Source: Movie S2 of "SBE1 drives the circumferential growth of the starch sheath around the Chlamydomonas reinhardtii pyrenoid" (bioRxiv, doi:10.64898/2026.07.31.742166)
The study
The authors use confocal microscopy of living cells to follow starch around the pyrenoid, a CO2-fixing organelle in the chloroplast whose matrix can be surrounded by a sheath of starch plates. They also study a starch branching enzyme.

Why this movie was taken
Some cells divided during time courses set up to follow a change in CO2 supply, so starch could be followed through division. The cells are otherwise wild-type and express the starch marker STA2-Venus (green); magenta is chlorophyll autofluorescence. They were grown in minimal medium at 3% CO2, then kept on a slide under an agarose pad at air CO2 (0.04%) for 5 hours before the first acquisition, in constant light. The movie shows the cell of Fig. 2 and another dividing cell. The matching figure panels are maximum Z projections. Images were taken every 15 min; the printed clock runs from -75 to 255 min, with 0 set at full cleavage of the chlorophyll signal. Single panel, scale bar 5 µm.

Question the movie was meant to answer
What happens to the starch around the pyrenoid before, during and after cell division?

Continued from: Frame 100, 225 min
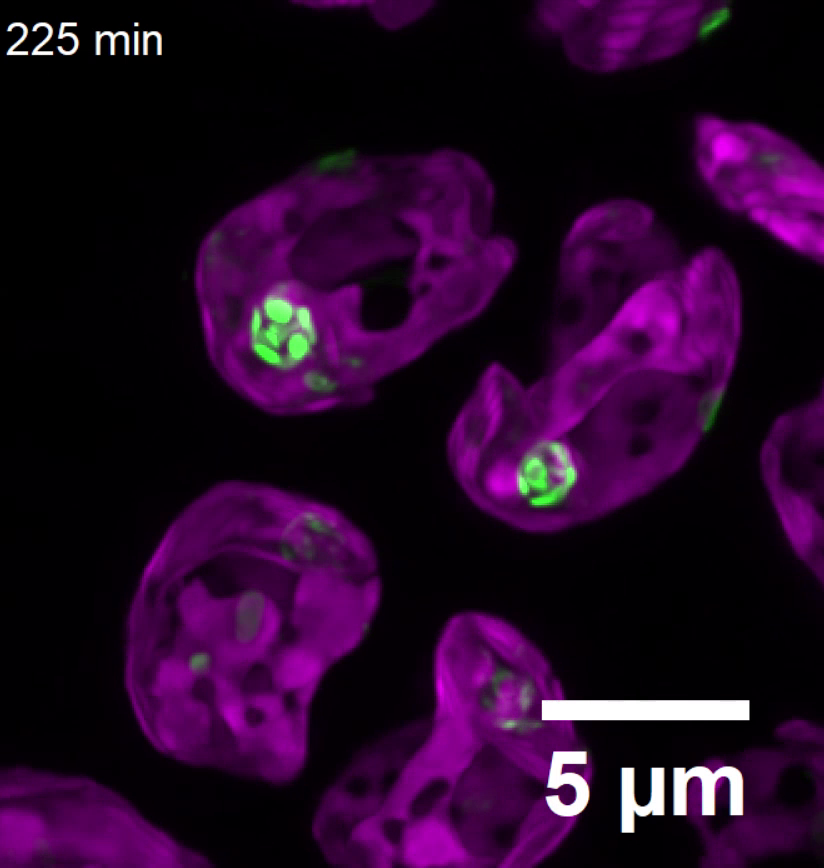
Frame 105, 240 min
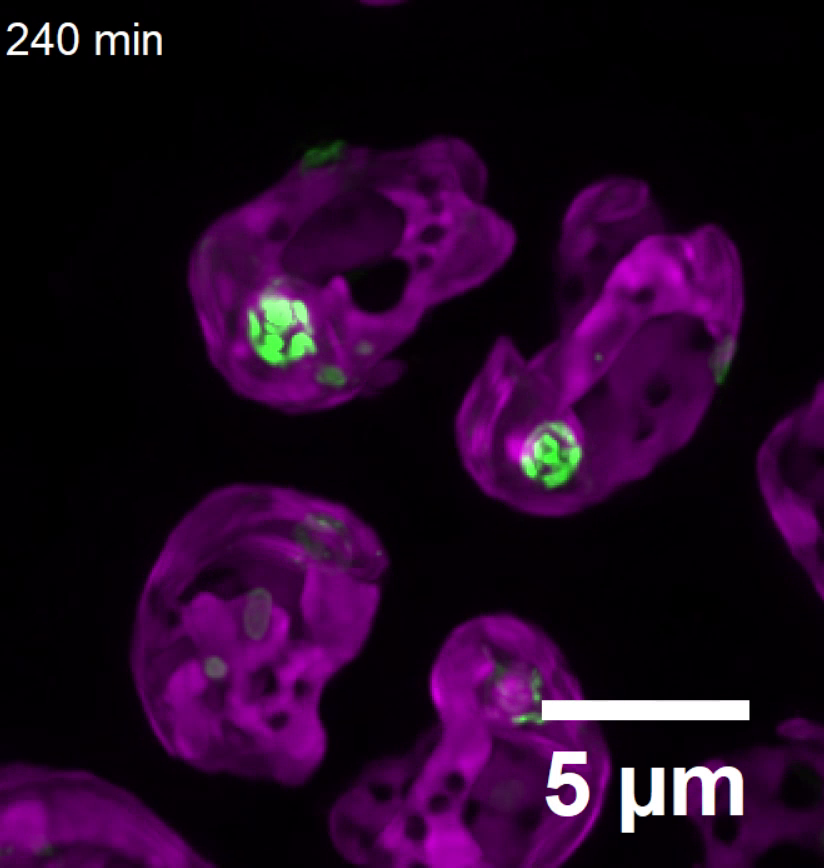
Both daughters of the first division are holding their sheaths without obviously enlarging the pyrenoid sites. In the starch-rich one, the oval plates of 225 min now look like angular pieces with narrow dark seams. The outline has not shrunk and the plates cover about as much of it as at 195-210 min, so turning is more likely than tighter packing in 15 min. Two weaker bodies remain outside. The starch-poor sister, still about 1.4 to 1.5 µm wide, shows an angular central plate ringed by others, as expected of a tiled shell. Little inherited starch has therefore not prevented sheath formation.

Single patches at the outer chloroplast edge of both daughters could be carotenoid-rich eyespots rather than starch; in other work the eyespot is not inherited but forms anew each cell cycle (PMC3276157).

The second pair stays much fainter than it was soon after cleavage. One daughter's thin plates frame part of a rounded, chlorophyll-containing site, perhaps thylakoid tubules or overlying membranes; the scale bar hides one edge, so how far the plates close around it cannot be judged. Its sister's mesh looks flattened and less regular, probably from turning.

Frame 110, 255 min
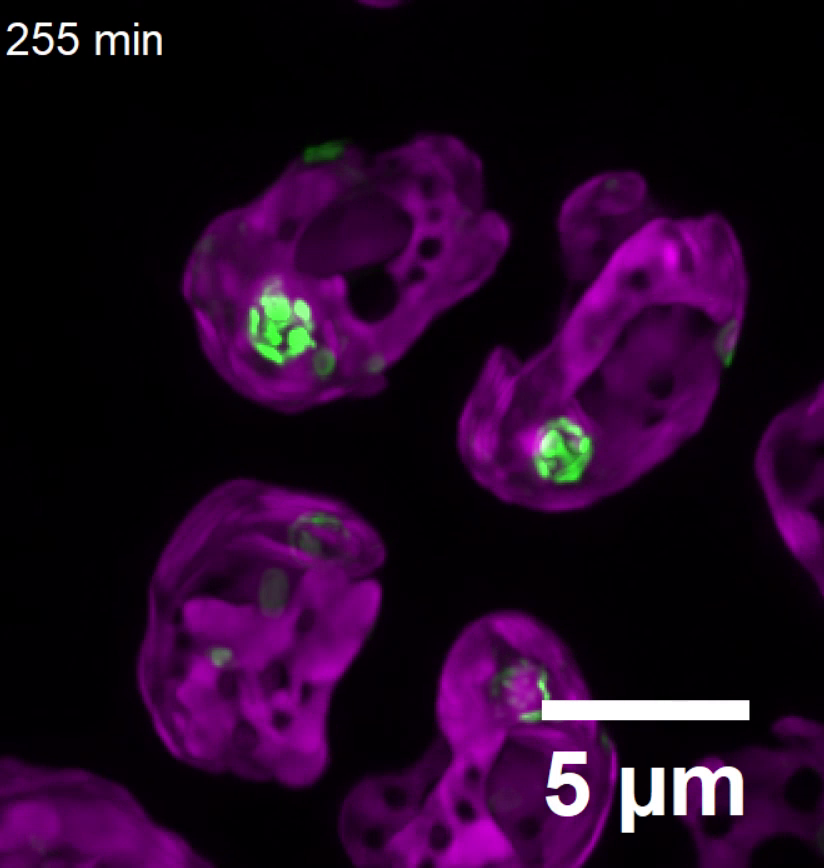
The first division's daughters are holding and still adjusting their starch sheaths. The starch-poor one keeps a faceted, nearly closed STA2-marked shell about 1.4 µm wide. Its central plate is replaced by a bright plate to one side, more likely from turning than from plate exchange within 15 min. In the starch-rich one, plates again look rounded with narrow gaps, within an unchanged outline. One rimmed outlying body now lies against its cluster and the other remains outside, so recruitment is still incomplete.

The second pair keeps only weakly marked sheaths. The sister's mesh regains a clearer oval outline, with one brighter plate along it, so its flattening was probably turning. The other daughter's plates follow much of the visible edge of a site with chlorophyll inside, perhaps thylakoid tubules, but the scale bar covers the rest.

Overall, the sheath opens before cleavage and its plates pass unequally to the daughters. In the first pair sheaths re-form over two to three hours, by gathering and gap filling in one daughter and by strong STA2 gain in the other, whereas the second pair forms outlines while losing STA2 signal. Without a matrix marker or a measure of starch mass, growth, rearrangement and enzyme turnover cannot be separated.

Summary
The solid starch plates around a pyrenoid cannot be pinched in two like its liquid-like matrix. In both dividing cells, STA2-marked plates came apart before the chloroplast cleaved. In the first cell, a closed-looking shell about 2 µm wide (-75 min) loosened by -60 min and scattered along the chloroplast base by -30 min, with no fall in its summed STA2 signal. Cleavage finished at 0 min, passing between plates and leaving one daughter with at least six bodies and the other with about three, roughly a sixth of the signal. The second cell repeated this order from 15 to 60 min.

The first pair then rebuilt by two routes. The starch-poor daughter formed arcs by 75 min, a near-continuous ring by 120–135 min and a mesh about 1.4 µm wide by 180 min, as its STA2 signal tripled. Its sister gathered thick inherited plates around a site within about 60–90 min, and fainter STA2 then filled the gaps up to about 195 min. The second pair formed ring-like outlines but lost more than half of its STA2 signal by 225 min. STA2 marks an enzyme, and the matrix is unseen.

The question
The starch sheath opens before division, its plates are shared during cleavage, often unequally, and sheath-like arrangements return over the next two to three hours.

The movie answers the opening and inheritance clearly, though in only two cells: compare -75, -45, -30 and 0 min, then 0, 30 and 60 min for the second cell. Unchanged STA2 signal argues against wholesale breakdown beforehand. The timing is not universal: in another movie of the same study (S3) the sheath splays mainly around cleavage, one daughter takes nearly all the plates, and the plate signal is almost lost at a second division before new sheaths appear in the daughters.

It answers rebuilding partly. Frames at 60, 135, 180 and 255 min show the first pair gaining organised shells, but STA2 relocation and viewing angle cannot be fully separated from new starch. Whether plates surround inherited or newly condensed matrix is not answered; in other work the matrix typically dissolves before chloroplast division and condenses soon after (PMC13086578).

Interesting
1. Sisters reached similar sheaths from very different inheritances: one mostly by new STA2-marked material, the other by gathering old plates and filling gaps. Pyrenoid surface, rather than inherited starch, may set the final sheath. Confidence: moderate for the difference, low for the cause, with one pair. Test: score many sister pairs, using a Rubisco marker and pulse-labelled starch or electron microscopy.

2. The two pairs diverged in the same images: the second pair's plates faded from 60 to 225 min while the first pair's held or gained, so general bleaching is unlikely. Faint oval starch, probably stromal, came into view in one fading daughter. Starch may be broken down or STA2 not replaced. Confidence: moderate for the fading, because projections and turning affect it, low for the cause. Test: 3D starch volume with a stain independent of STA2.

3. Isolated patches appear at the outer chloroplast edge of first-division daughters, faint at 45–60 min, clear by 75 min and lasting to the end, and earlier in a neighbour. They may be eyespots, which form anew each cell cycle (PMC3276157), so autofluorescence could be mistaken for starch. Confidence: moderate. Test: image cells lacking Venus, or co-label with EYE2.

